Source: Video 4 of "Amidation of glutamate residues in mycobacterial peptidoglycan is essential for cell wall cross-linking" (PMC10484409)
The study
The authors examine the MurT-GatD enzyme complex, which amidates D-glutamate in peptidoglycan precursors, using fluorescent cell wall probes, tagged proteins and CRISPRi knockdown in Mycobacterium smegmatis.

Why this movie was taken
It belongs to the time-lapse set of the M. smegmatis mc2 155 CRISPRi-MurT-GatD strain without the inducer anhydrotetracycline (ATc-), so the knockdown is not switched on; this is the comparison for induced cells. Bacteria sit in a microfluidic device under flowing 7H9 medium. They were labelled sequentially with two fluorescent D-amino acids that enter peptidoglycan: TADA, then HADA. Red is taken to be TADA and blue HADA, over a greyscale transmitted-light image. Single panel; one image every 10 min; printed clock (h:min) runs from 00:00 to 23:20. The figure made from these movies gives a 5 µm scale bar; the bar here is probably the same.

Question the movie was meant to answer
How do these cells grow and divide without knockdown, and where is each label found over time?

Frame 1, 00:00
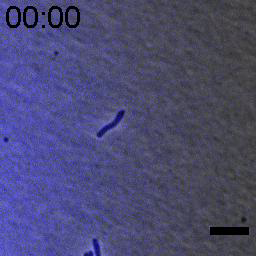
A single *M. smegmatis* rod, with at least two others at the field's edge, is starting out in flowing 7H9 with its MurT-GatD genes uninduced for knockdown. MurT-GatD converts the D-glutamate of lipid-linked peptidoglycan precursors to D-isoglutamine; in other work, this amidation makes the precursors better substrates for the enzymes that crosslink them. Mycobacteria are known to insert new wall just behind their poles and at the septum, usually faster at the old pole. The sidewall adds little length, although D-amino acid probes do label it, largely through L,D-transpeptidase remodelling (PMC6191288). TADA and HADA therefore mark wall made or remodelled while each dye is supplied.

The central cell is an intact, gently bent rod about 4.6 µm long if the bar is 5 µm, within the normal range for this species, with no bulging or lysis. It shows no clear septum, so its division stage is unknown. Neither label marks its wall: there is no TADA signal, and the HADA-channel haze fills the medium, strongest toward one side, most likely free dye in the flow. One frame cannot show whether the cell is growing.

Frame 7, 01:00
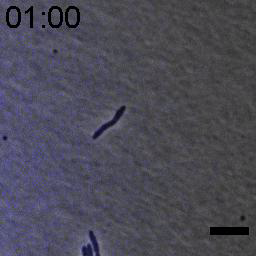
The uninduced cell is elongating without a long lag, so its envelope machinery is working soon after loading into the chamber. The rod gains roughly 1 µm over the hour, about a fifth of its length, gradually rather than in a jump. If exponential, that would double its length in about 3.5 h, near the roughly 3 h usual for *M. smegmatis* in rich medium. The arms on either side of the bend lengthen by similar amounts, about 0.5 µm each, and the bend keeps its angle. This fits insertion near both poles, but without a wall mark it cannot exclude sidewall growth or identify the old pole. No completed septum or separation is visible.

The neighbours at the lower edge extend farther into view, probably by growth, though hidden siblings could be pushing them. HADA-channel haze fades steadily from the medium, as expected of leftover free dye being washed out by the flow; neither HADA nor TADA resolves into polar or septal bands.

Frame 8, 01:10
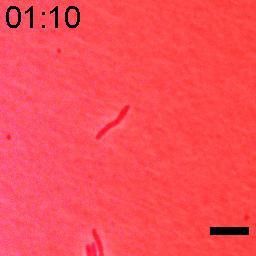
TADA now arrives at the cells: the probe floods the medium within one ten-minute interval, and wall made or remodelled from here on can take it up. The TADA channel rises abruptly to a saturated plateau across the whole field, as expected when labelled medium is switched into the flow. The rods stand out as darker bodies because they exclude free dye, so the brightness itself is not wall label; any incorporation is hidden beneath it. Even so, this fixes the start of the TADA pulse.

The central rod meanwhile shows no resolvable change in growth. Its length rises by about 0.15 µm, as its earlier rate predicts but close to the measurement limit, and its bend is unchanged. It stays intact, with no visible septum, so the dye causes no immediate damage. The edge neighbours also remain whole.

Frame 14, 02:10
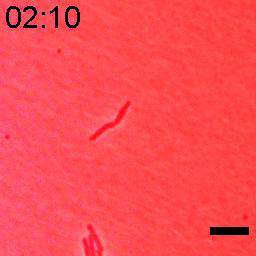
The uninduced rod keeps elongating steadily while bathed in TADA, adding about 1.2 µm over the hour to reach 7.1 µm if the bar is 5 µm. That is again about a fifth of its length, so the probe does not visibly slow growth. The arms on either side of the central bend lengthen by similar amounts, roughly 0.6 µm each. This fits wall insertion near both poles, with no clear old-pole bias. New wall should be taking up TADA throughout, but the dye-filled medium hides it.

The bend near midcell sharpens gradually, from about 20° to nearly 30°. Growth against surface adhesion or confinement could drive this; a weak spot at a future division site is also possible, but no septum is visible. Mycobacterial V-snapping is known to be abrupt, unlike this slow change.

The edge neighbours extend and splay, and the longest becomes more angular, through bending or perhaps division just at the edge. A trace of HADA passes through the medium at about 01:50 and clears again, too brief and weak to leave a visible mark.

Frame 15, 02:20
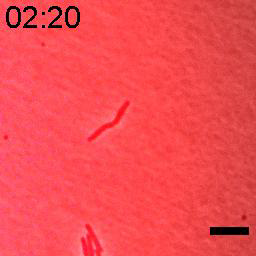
The TADA pulse is ending: probe-free medium is reaching the chamber, and free dye begins to clear from one side of the field. The TADA channel drops there while the rods stay dark against it, and no cell could produce that pattern. A flow that replaces dye from one side would, so wall built after about this time should carry progressively less TADA. By this reckoning the cells have had roughly 70-80 minutes of TADA.

The uninduced rod is probably still elongating, but ten minutes is too short to prove it. Its length goes from about 7.1 to 7.3 µm if the bar is 5 µm, matching the hourly rate but close to the measurement error. The bend keeps its angle and no septum or separation is visible, so the cell neither snaps nor divides here. The edge neighbours also keep their arrangement. Label in the envelope is still hidden by the remaining dye.

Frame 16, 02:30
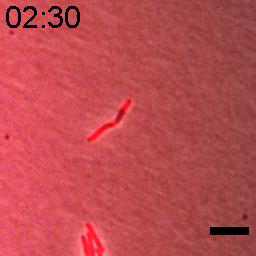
The uninduced rod now shows the TADA it built into its wall during the pulse, because free dye is washing out of the medium. The rod and its edge neighbours outshine their surroundings for the first time. The loss of background unmasks label incorporated over the previous 70-80 minutes, rather than label added in these ten.

The signal is uneven, as polar growth predicts: both ends are strongly labelled, and one arm has a dim stretch of roughly 1.5 µm of sidewall between its tip and the bend. The other arm is labelled throughout, most strongly toward its tip. A weaker local maximum lies at the bend, a first hint that wall is also being made at midcell. Label reaching close to both tips is expected, since TADA has only just been withdrawn.

The rod lengthens slightly, to roughly 7.5 µm if the bar is 5 µm, and stays sharply bent where that midcell label lies. The halves remain joined, with no visible separation. HADA remains unresolved.

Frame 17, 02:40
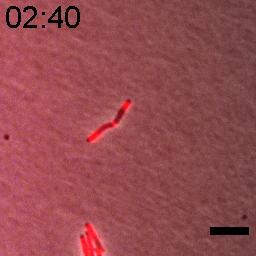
The uninduced rod now shows three sites of wall synthesis during the TADA pulse: both poles and midcell. TADA is strongest near the two ends, with a smaller maximum at the bend and dimmer sidewall on either side. That central peak fits early septal synthesis, so the bend probably marks the coming division site, although the halves are still joined and length is unchanged within error.

Both tips begin to darken, as do two neighbours' at the edge. The caps are probably the first wall made since TADA was withdrawn, only 20 minutes ago. They are barely resolvable, as expected: each pole has been adding roughly 0.6 µm per hour, so only about 0.2 µm should have formed.

The TADA bands extend about 2 µm from one tip and 1.4 µm from the other, assuming a 5 µm bar, more than the roughly 0.6 µm each pole gained during the pulse. Blur accounts for part of this, and probe exchanged into existing wall probably for the rest, since D-amino acids are known to enter mycobacterial wall by remodelling (PMC6191288). HADA is unresolved.

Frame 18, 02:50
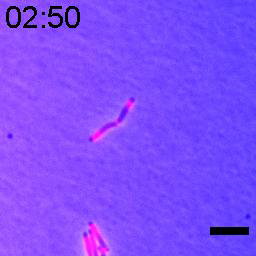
HADA now replaces TADA in the flow, opening the second labelling period about half an hour after TADA began to clear. The HADA channel jumps to saturation across the cell-free medium while residual TADA haze continues to fall, so this is free dye arriving, not incorporation. Wall made from here on can take up HADA, but the bright medium hides it.

The uninduced rod keeps its TADA pattern through the switch: strong bands near both poles, dimmer sidewall and a smaller maximum at the bend. Thin TADA-poor tips lie beyond the bands, now about 0.2-0.3 µm by the band edges (5 µm bar), and the edge neighbours have them too. These hold the short stretch of wall built between the two dyes. They look tinted by HADA, but so do debris specks, so no wall label can be read yet.

The TADA zone remains longer in the lower-left arm. That pole need not have grown faster, because both arms lengthened about equally during the pulse; more remodelling in that arm could also lengthen the zone. The rod is now about 7.9 µm long, and its halves remain joined.

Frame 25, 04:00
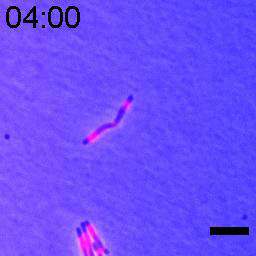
The rod adds wall at both tips throughout the HADA pulse, and the TADA bands serve as landmarks. The outer edges of the two bands start about 0.2-0.3 µm from the tips and end about 0.5-0.65 µm away, assuming a 5 µm bar, so each pole has extended roughly 0.35 µm beyond its band. Falling TADA haze would not push the tips outward, so these caps very probably contain wall made after TADA was withdrawn, while older wall moves little. HADA has been in the medium all this time, so most of this wall should carry it, but the dye-filled medium still masks it.

The arms lengthen about equally, by a little over 0.4 µm each, so the longer lower-left TADA zone gives no support for faster growth there. Total length reaches about 8.8 µm, perhaps at a slower rate than during the TADA pulse. The bend sharpens further and keeps its small TADA maximum, consistent with a maturing septum, but the halves remain joined.

The edge neighbours also lengthen their caps, and the middle one nearly catches the leading tip, through faster polar growth or sliding.

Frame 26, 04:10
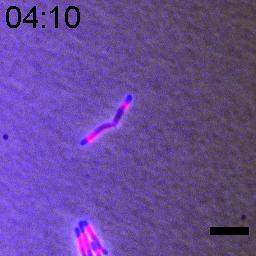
The uninduced rod now reveals HADA in its polar caps, because the HADA pulse has ended and free dye is washing out. Both TADA-poor tips outshine the clearing medium while the debris specks stay dark, and the edge neighbours' tips match. The cell incorporated this label over the previous 70-80 minutes rather than in the last ten. The order, TADA-labelled wall behind and HADA toward the tip, matches the order of the two pulses and shows that newer wall lies nearer the pole.

HADA reaching the very tip is expected, since the dye was supplied until now. Blue autofluorescence, known in mycobacteria from cofactor F420, could contribute, but should fill the cytoplasm, whereas the upper arm near the bend is dimmer. HADA is not exclusive to the caps: the TADA bands carry some too, as continued remodelling or blur would produce.

Length is near 9 µm (5 µm bar), the bend has sharpened to about 40°, and the halves remain joined.

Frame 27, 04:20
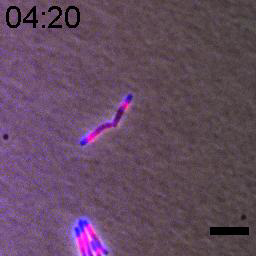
The uninduced rod's HADA pattern becomes clear as the free dye clears: strong at both poles, weaker along the sidewall, with another maximum at the bend. The midcell signal is about twice that of the adjacent upper arm, so septal synthesis at the bend continued through the HADA pulse as it did through the TADA pulse. The debris specks lose their tint while the caps and bend do not. The dark arm between them argues against cofactor F420 autofluorescence, which should fill the cytoplasm, and leaves incorporated wall label as the better explanation.

HADA looks strongest where the cap meets the TADA band, with the extreme tips slightly darker. This may be the first wall made since HADA was withdrawn, but the two channels are slightly offset sideways, so fine ordering is uncertain.

Length is about 9.2 µm and the halves remain joined, though the corner at the bend is now sharp. The edge neighbours' leading tips advance perhaps 0.2-0.3 µm (5 µm bar), through growth or sliding. One HADA-rich, TADA-poor patch within that group could be a division site or another cell's pole.

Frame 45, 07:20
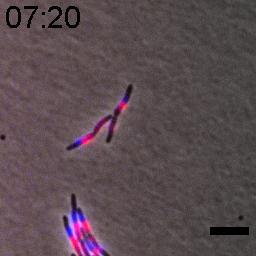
The uninduced rod has divided at its bend, and its two daughters now grow past each other. The outer daughter's new pole begins to protrude beyond the junction by about 04:40-05:00 and then extends gradually. The daughters are about 7.4 and 8 µm (5 µm bar), so their summed length has risen from about 9 to 15 µm, keeping the roughly 4 h doubling time. The midcell label at the bend therefore marked a septum.

The outer, old poles end in dark wall of roughly 1.2-1.4 µm, leaving HADA and then TADA in order behind it; the first dark tips appear by about 05:00, soon after HADA was withdrawn. The new poles grow too. The outer daughter carries weak TADA and HADA set back about 1.5 µm from its new pole, fitting septal label left behind as unlabelled wall is added. Wall on the new-pole side of the main TADA bands lengthens about as much as wall on the old-pole side, roughly 2.5 µm summed in each case, so this cell shows no clear old-pole advantage.

At the edge, one neighbour extends a dark tip first, another later and a third barely, so poles elongate at different rates or restart at different times. A slow phase followed by fast growth is known for new mycobacterial poles (PMC6978421).

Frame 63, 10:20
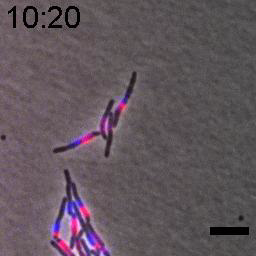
The uninduced lineage completes a second round of division, and the old labels pass almost entirely to the two cells that keep the original poles. Both daughters divide at about 08:00-08:30, a little over 3 h after the first visible separation; the lower-left one splits at a bend already present at 07:20. Their summed length rises from about 15 to 24 µm (5 µm bar), again close to a 4 h doubling.

The outer cells keep the HADA and TADA bands behind dark caps of about 2-3 µm, while the inner sisters have only weak label flanked by dark ends. Wall is therefore added beyond the bands while labelled wall is retained. The outer cells are longer, about 6-7 against 5-5.5 µm, fitting the old-pole advantage known in mycobacteria, though placement of the septum also sets these sizes.

At the edge, the neighbour that lagged now extends a clear dark tip, favouring delayed polar growth over arrest. Another bows outward and meets an adjacent cell end at a sharp angle, probably a division.

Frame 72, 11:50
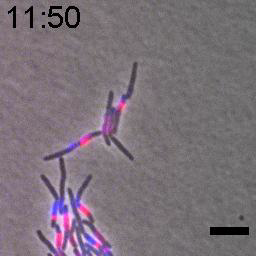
The uninduced lineage enters a third round of division, and it starts producing old-pole cells with almost no old label. Two edge neighbours bend sharply at the outer edge of their HADA bands by 11:40, and the central lineage's upper outer cell kinks at the same place by 11:50. Growth beyond HADA has moved the division site to this boundary, so each dark arm, about 3-4 µm (5 µm bar), is probably a daughter built after both pulses. Its sister keeps HADA and TADA, reversing the previous division's sharing of label.

An inner cell's dark arm swings outward abruptly between 10:40 and 10:50, then mainly extends. This resembles V-snapping, known in mycobacteria when the outer wall joining finished daughters fractures, though crowding could contribute. The left neighbour's lean likewise reverses within 20 min.

The lower-left outer cell lengthens from about 6 to 8 µm without visible separation, so sisters divide out of step. Its HADA band pales, possibly through bleaching or display changes.

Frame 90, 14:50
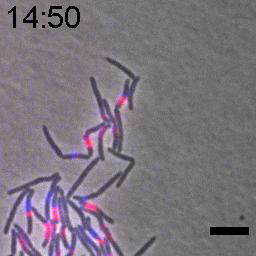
The uninduced lineage completes its third round of division and starts a fourth, now in cells that carry almost no old wall. At the kinks seen at 11:50, the upper outer cell and edge neighbours fold into dark and labelled sisters. The upper pair then grow past each other: a dark tip extends beyond the labelled sister's HADA band and a stub beyond the dark one, so both new poles elongate. That dark daughter grows from nearly 5 to about 8.5 µm (5 µm bar), kinking at its middle from 13:20. A dark inner cell also folds sharply by 14:20. These folds deepen over tens of minutes, so growth and crowding probably turn the arms after any initial snap.

The lower-left outer cell differs: it bends between HADA and TADA, and dark wall widens that gap. A division there, followed by growth from both new poles, fits best and would give each daughter one label. The HADA daughter kinks again by 14:50. TADA bands stay compact throughout, supporting retention of inert wall.

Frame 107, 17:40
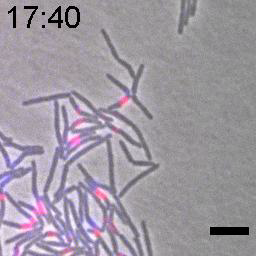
The uninduced lineage keeps growing and dividing at an undiminished rate in cells built almost wholly after both pulses. The dark inner cells folded at 14:50 lengthen from about 3.7 to 6 µm each (5 µm bar), still near a 4 h doubling. One has kinked again, as has the farthest dark cell by 17:40; both kinks are probable next division sites.

Above them, the cell keeping HADA and TADA bends at its HADA boundary between 16:20 and 16:40, as its dark sister's arm also swings away. The speed fits V-snapping, and another division there would leave both bands in one daughter again. The lower-left HADA cell instead folds gradually, and a neighbouring dark arm swings down and later back out, so contact with growing neighbours probably turns some arms.

TADA bands stay compact while HADA fades, probably through bleaching or display changes, because turnover should also erode TADA. Dark rods enter from the far edge, advancing over 4 µm in under two hours, probably by pushing as well as tip growth.

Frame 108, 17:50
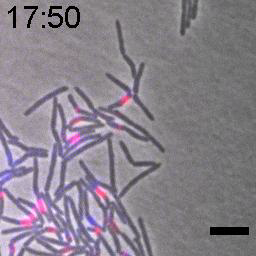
The uninduced cells mostly reposition in this interval, as connections and contacts holding them under strain appear to give way. A dark rod at the colony's outer left edge pivots by about 20° and a gap opens between its end and its partner, so these sisters are now visibly separate. Deeper in, an inner dark cell turns from a smooth curve into a sharp corner, with an angle change of only about 10°. That fits a septum giving way there, probably by V-snapping, but crowding could also sharpen it.

The bowed rod on the right straightens and its tip swings outward by about 2 µm (5 µm bar) without clear lengthening. It was probably bent against its neighbours and sprang back elastically. The farthest dark cell also swings about its base, but its kink barely changes, so the division predicted there is not visible. The folded cell near it keeps its kink too. TADA and HADA stay with their cells, as expected for inert wall.

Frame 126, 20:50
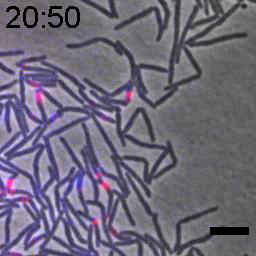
The uninduced lineage keeps dividing without apparent slowing, mostly in cells with almost no labelled wall. The farthest dark cell has separated at the kink seen earlier, with overlapping new ends evident by about 18:50-19:00. Its outer daughter grows from roughly 4.4 to 7.5 µm (5 µm bar), near the earlier 4 h doubling, and curves sharply between 20:10 and 20:20, perhaps approaching its own division.

A dark rod at the lower edge is straight at 20:30 but sharply folded by 20:40, with little added length. So fast a turn fits V-snapping, with turgor and wall stress breaking one side of the outer wall while the other acts as a hinge. An inner folded pair straightens, then refolds, so neighbours also turn linked sisters.

A separate dark group grows in from the far edge and meets this colony. One TADA band shows a dark gap from about 18:50 and resolves into two, whose peaks move from about 1.1 to 1.6 µm apart by 20:20. Division within labelled wall, followed by unlabelled growth between the halves, would do this, though two labelled cells sliding apart remains possible. Other TADA bands stay compact. The crowded cells' faint HADA tint is probably haze, not new incorporation, since no dye reappears in the open medium.

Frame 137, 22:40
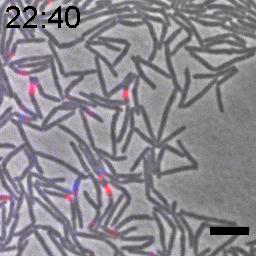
The uninduced lineage keeps growing in the old-wall-poor cells, and the crowd now moves them as much as growth does. The dark colony from the far edge packs in densely. One of its rods drives its end about 7 µm (5 µm bar) toward the first colony between 20:50 and 22:20, meeting the folded cells there. That is several times the roughly 0.6 µm per hour that each founder pole added early on, so growing siblings probably push it. A folded pair nearby closes until its arms lie almost parallel.

A rod with TADA at its end is carried over 4 µm and comes to rest against the HADA-labelled cell by 22:20. The two labels are therefore adjacent here through contact between cells, not growth order within one wall.

The general HADA-channel tint drops sharply between 22:20 and 22:30, but the HADA bands dim by about half as well, so a change in exposure or display is the likeliest cause and no loss of wall label can be inferred. The split TADA bands move only slightly farther apart, to nearly 2 µm, while the gap between them darkens; this strengthens the case for division there without proving it.

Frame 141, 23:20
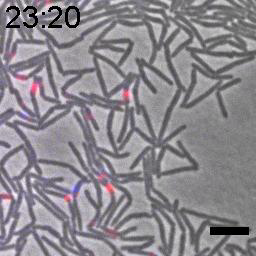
The uninduced lineage ends the movie intact and still crowding itself into new arrangements; forty minutes is too short to measure growth in most cells. A dark rod between the folded cells pivots by about 30° over successive frames, its free end travelling nearly 3 µm (5 µm bar) until it lies along a neighbour. Such a stepwise turn without clear lengthening suggests pushing by growing neighbours or release of strain. Two rods of the packed group near the TADA-labelled cells also close side by side.

At the open edge of the far colony, two ends about 1 µm apart meet by 22:50 in a sharp corner. Contact between cells can therefore mimic the fold of just-divided sisters, so some static folds I read as divisions are less certain.

TADA stays compact even in a rod that rotates, and HADA keeps its narrow band, so both labels remain in old wall while most of the colony carries almost none.

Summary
*M. smegmatis* extends by adding wall near its poles and divides by building two new poles at a septum, while older wall is largely retained. Both dyes are supplied during the movie: TADA fills the medium from 01:10 to 02:20 and HADA from 02:50 to 04:00, each then washing out. The uninduced founder grows from about 4.6 µm at 00:00 to 9 µm at 04:10 (5 µm bar assumed), without obvious slowing as TADA arrives. After washout, TADA lies near both poles and, more weakly, at the midcell bend. HADA then appears nearer the tips and again at the bend, and unlabelled wall lies beyond HADA from about 05:00. Daughters separate at the bend from about 04:40-05:00, and both divide again around 08:00-08:30, close to a 4 h doubling in length. From 11:40, division near the outer edge of HADA begins to yield old-pole cells with almost no label. Growth continues without obvious slowing, and crowding increasingly bends and carries cells. By 23:20 the dense colony, which includes cells from outside the field, is mostly unlabelled, with compact TADA and a little HADA persisting in a few cells.

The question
The movie answers this well for wall order, more loosely for lineage. Without induction, cells elongate from both poles, divide repeatedly and show no evident bulging or lysis. The two timed pulses mark older wall behind the pole (TADA), then later wall nearer the tip (HADA), followed by unlabelled wall (02:40, 04:20, 07:20). Both also mark midcell before division, and that label ends up behind a growing new pole (07:20). Division then concentrates the labels in few descendants (14:50, 23:20). The TADA bands are longer than the growth during the pulse, so some label probably entered existing wall by remodelling, as known for these probes (PMC6191288). Free dye hides wall label during each pulse. The septum itself is not resolved, some later folds may be contacts, and crowding prevents full lineage tracing. The effect of knockdown needs the induced movies; normal amidation here is assumed, not measured.

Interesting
The founder's bend, present at 00:00 and sharper by 02:10, carries TADA by 02:30 and HADA by 04:20, then divides. Septal synthesis was therefore under way there two hours or more before visible separation. The bend precedes the visible label, but whether shape positions the septum or an early septum makes a weak hinge is uncertain. Atomic force microscopy with tagged FtsZ or Wag31 would show which comes first.

The founder's poles advance about equally from 02:50 to 04:00, and by 07:20 the daughters have added about as much on the new-pole as on the old-pole side of their TADA bands. Old-pole bias is known in mycobacteria, where a new pole typically grows slowly for about 3 h before speeding up (PMC6978421). The founder's poles could both have been past that phase, but fast growth of newly made poles would be unusual. Confidence is low with one lineage and coarse resolution; tracking pole age across many labelled cells would test it.

HADA fades more than TADA, and its bands become few. Bleaching, display changes or fewer cells inheriting a band are likeliest, but selective remodelling of newer polar wall is possible. Swapping the dye order, keeping exposure fixed and using unilluminated controls would separate these.

